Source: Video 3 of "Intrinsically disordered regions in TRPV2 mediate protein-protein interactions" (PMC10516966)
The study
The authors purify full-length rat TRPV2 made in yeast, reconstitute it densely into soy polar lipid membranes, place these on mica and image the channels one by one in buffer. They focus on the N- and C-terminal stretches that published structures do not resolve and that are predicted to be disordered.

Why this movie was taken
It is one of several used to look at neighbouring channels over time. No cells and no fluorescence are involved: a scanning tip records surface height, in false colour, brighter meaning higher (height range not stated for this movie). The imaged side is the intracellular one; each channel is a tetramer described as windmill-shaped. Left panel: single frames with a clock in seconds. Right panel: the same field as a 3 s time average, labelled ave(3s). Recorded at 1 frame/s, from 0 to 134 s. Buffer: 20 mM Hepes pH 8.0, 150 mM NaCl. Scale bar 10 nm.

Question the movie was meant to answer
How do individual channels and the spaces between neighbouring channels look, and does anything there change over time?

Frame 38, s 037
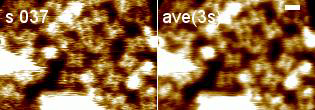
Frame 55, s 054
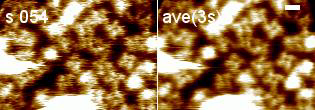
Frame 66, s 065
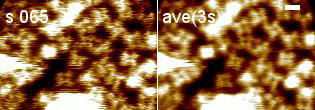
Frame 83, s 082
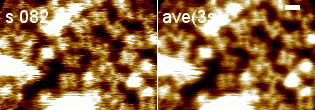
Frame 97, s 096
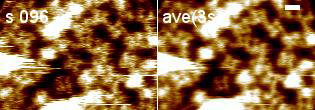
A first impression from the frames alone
One tetramer switches between a low and a raised height and back while keeping four lobes. Seen: the channel is dimmer than its neighbours until about s 031, rises at s 032-035, stays raised to about s 086, then falls and is a dim four-lobed ring by s 096. It is still low at s 117-131, when the tall masses are absent. The far-right windmill channel keeps its height. Known: a TRPV cytosolic face is a ring of ankyrin domains, with unresolved termini expected on that side. Inference: the channel may have two seatings or tilts, or an extended and a compact cytoplasmic face. The long dwells with changes over seconds suggest discrete states. Against this, the rise begins as the lower mass edges closer, so line levelling could contribute to it.

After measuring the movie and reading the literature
One channel looks taller, then lower again
In this movie one TRPV2 channel of the three we followed closely looks taller for about a minute and then lower again, but the movie cannot tell whether the protein changed, the membrane under it moved, or the image baseline drifted.

The first reader saw one four-lobed TRPV2 channel beside a dark gap brighten, stay bright and fade, and suggested two discrete states. No calibrated or unlevelled height exists for this movie and its darkest level is clipped, so the deciding test cannot be run.

The brightness course itself is real. In 1 of 3 closely tracked tetramers, the core averages 26-27 units to s30, 32-33 from s35 to s86, and 22 then 18 afterwards, with block errors of 0.5-1.5. Two parts of the description fail. The channel does not return to its first level but ends below it, and the far-right windmill used as a steady control varies nearly as much in block range, 14.5 against 19.6.

Whether there are two states is open. The heights are better described by one broad distribution, but the same test missed most planted two-level traces with an 11-unit gap and about a third with a 14-unit gap. Its negative answer therefore means little.

The floor beside the channel gives a split answer. When the channel rises, by 6.4 units, the valley to its right and the gap above hardly move (-1.0 and +0.4), so the rise is not a shared baseline there. When it falls, by 10.4, the right valley falls as far (11.2) but the upper gap, partly clipped, does not. The valley's correlation with the channel is high, 0.88, but other channels show 0.51-0.71, and part is blur or shared noise. The valley might be membrane, or flexible protein reaching toward a neighbour.

Two simple artefacts are unlikely alone. Objects on the same scan lines do not change with the channel, and distance to the lower tall mass does not predict its height. Slow changes of similar colour size are not rare: 3 of 9 tracked objects here and 14 of 62 in three other movies, although scales may differ and some objects are not tetramers.

The source paper uses this movie for lateral bridges between channels and reports one population height; I found no height trace of a single channel. The nearest opened result is MloK1, where single channels switch height with calibrated scale and ligand control.

Verdict: a local, reversible apparent height change is seen; its cause is not. I lean to a local membrane or baseline change (about 40%), with a tilt or internal change at about 25%. Many channels in raw scans with unclipped lipid would decide.

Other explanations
1. Tilt or internal change of the channel, or flexible termini lying on or off its face: about 25%. For: the rise is relative to both measurable floors, and the fall is relative to the upper gap (22.9 to 13.3). Against: the fall vanishes relative to the right valley (10.2 to 10.9); no ligand or buffer change is stated; two levels not shown.
2. Action of the lower mass: about 15%. For: the gap below narrows from about s32 and the strip below brightens (5 to 21-29). Against: no correlation of height with distance (r=-0.02 s0-114; 0.00 s35-114), and the mass is nearest at s87-95 when the channel has fallen.
3. Tip or global contrast change: about 10%. For: partial co-variation with the far-right windmill (block r=0.66, p=0.03, 11 blocks). Against: field contrast only 12.3-13.6; central tetramer does not follow (r=-0.18).
4. Whole-row levelling alone: about 7%. Against: same-row reference stays 37-47 and is high (47) at s92-95 when the channel is low (32); r=0.10.
5. Noise: about 3%; block errors are 0.5-1.5 against changes of 6-10.

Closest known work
PMC5034309 (passages opened), the nearest: HS-AFM of MloK1 tetramers, single channels blink between at least two heights (about 1.6 to 2.0-2.8 nm). Same: reversible height change of a single tetrameric channel. Different: 1-2 frame blinks, calibrated nm, ligand control, stable neighbour in the same patch.
PMC6927688 (passages opened): CorA changes protrusion by about 1.5 nm when Mg2+ is removed, losing symmetry.
PMC6544438 (passages opened): cryo-EM of TRPV2 with resiniferatoxin; ankyrin assembly expands about 10 Å and rotates 3 degrees. Static, with agonist.
PMC6255864 (search listing only): HS-AFM height spectroscopy method.
Left as new if real: one TRPV2 channel with a tens-of-seconds height change and no ligand. None of 6 searches listed such a result for TRPV2.

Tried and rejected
Fixed-ROI trace: the channel drifts. First tracker: off-centre early, exaggerated the early low; its per-lobe traces were not used. Fixed-grid null: inflated by moving blobs. In the tracked survey the target's own mean range is 13.5, near the median of 12.9. BIC test for two levels: withdrawn as evidence after planted traces showed low power. BIC on core-minus-right also favours one level (884.0 v 899.3), with the same weakness. My earlier reading that most of the change disappears against the adjacent floor holds only for the fall against the right valley, so it was narrowed. Movie 6 grid: another colour scale, about 80 s, not used as a control.

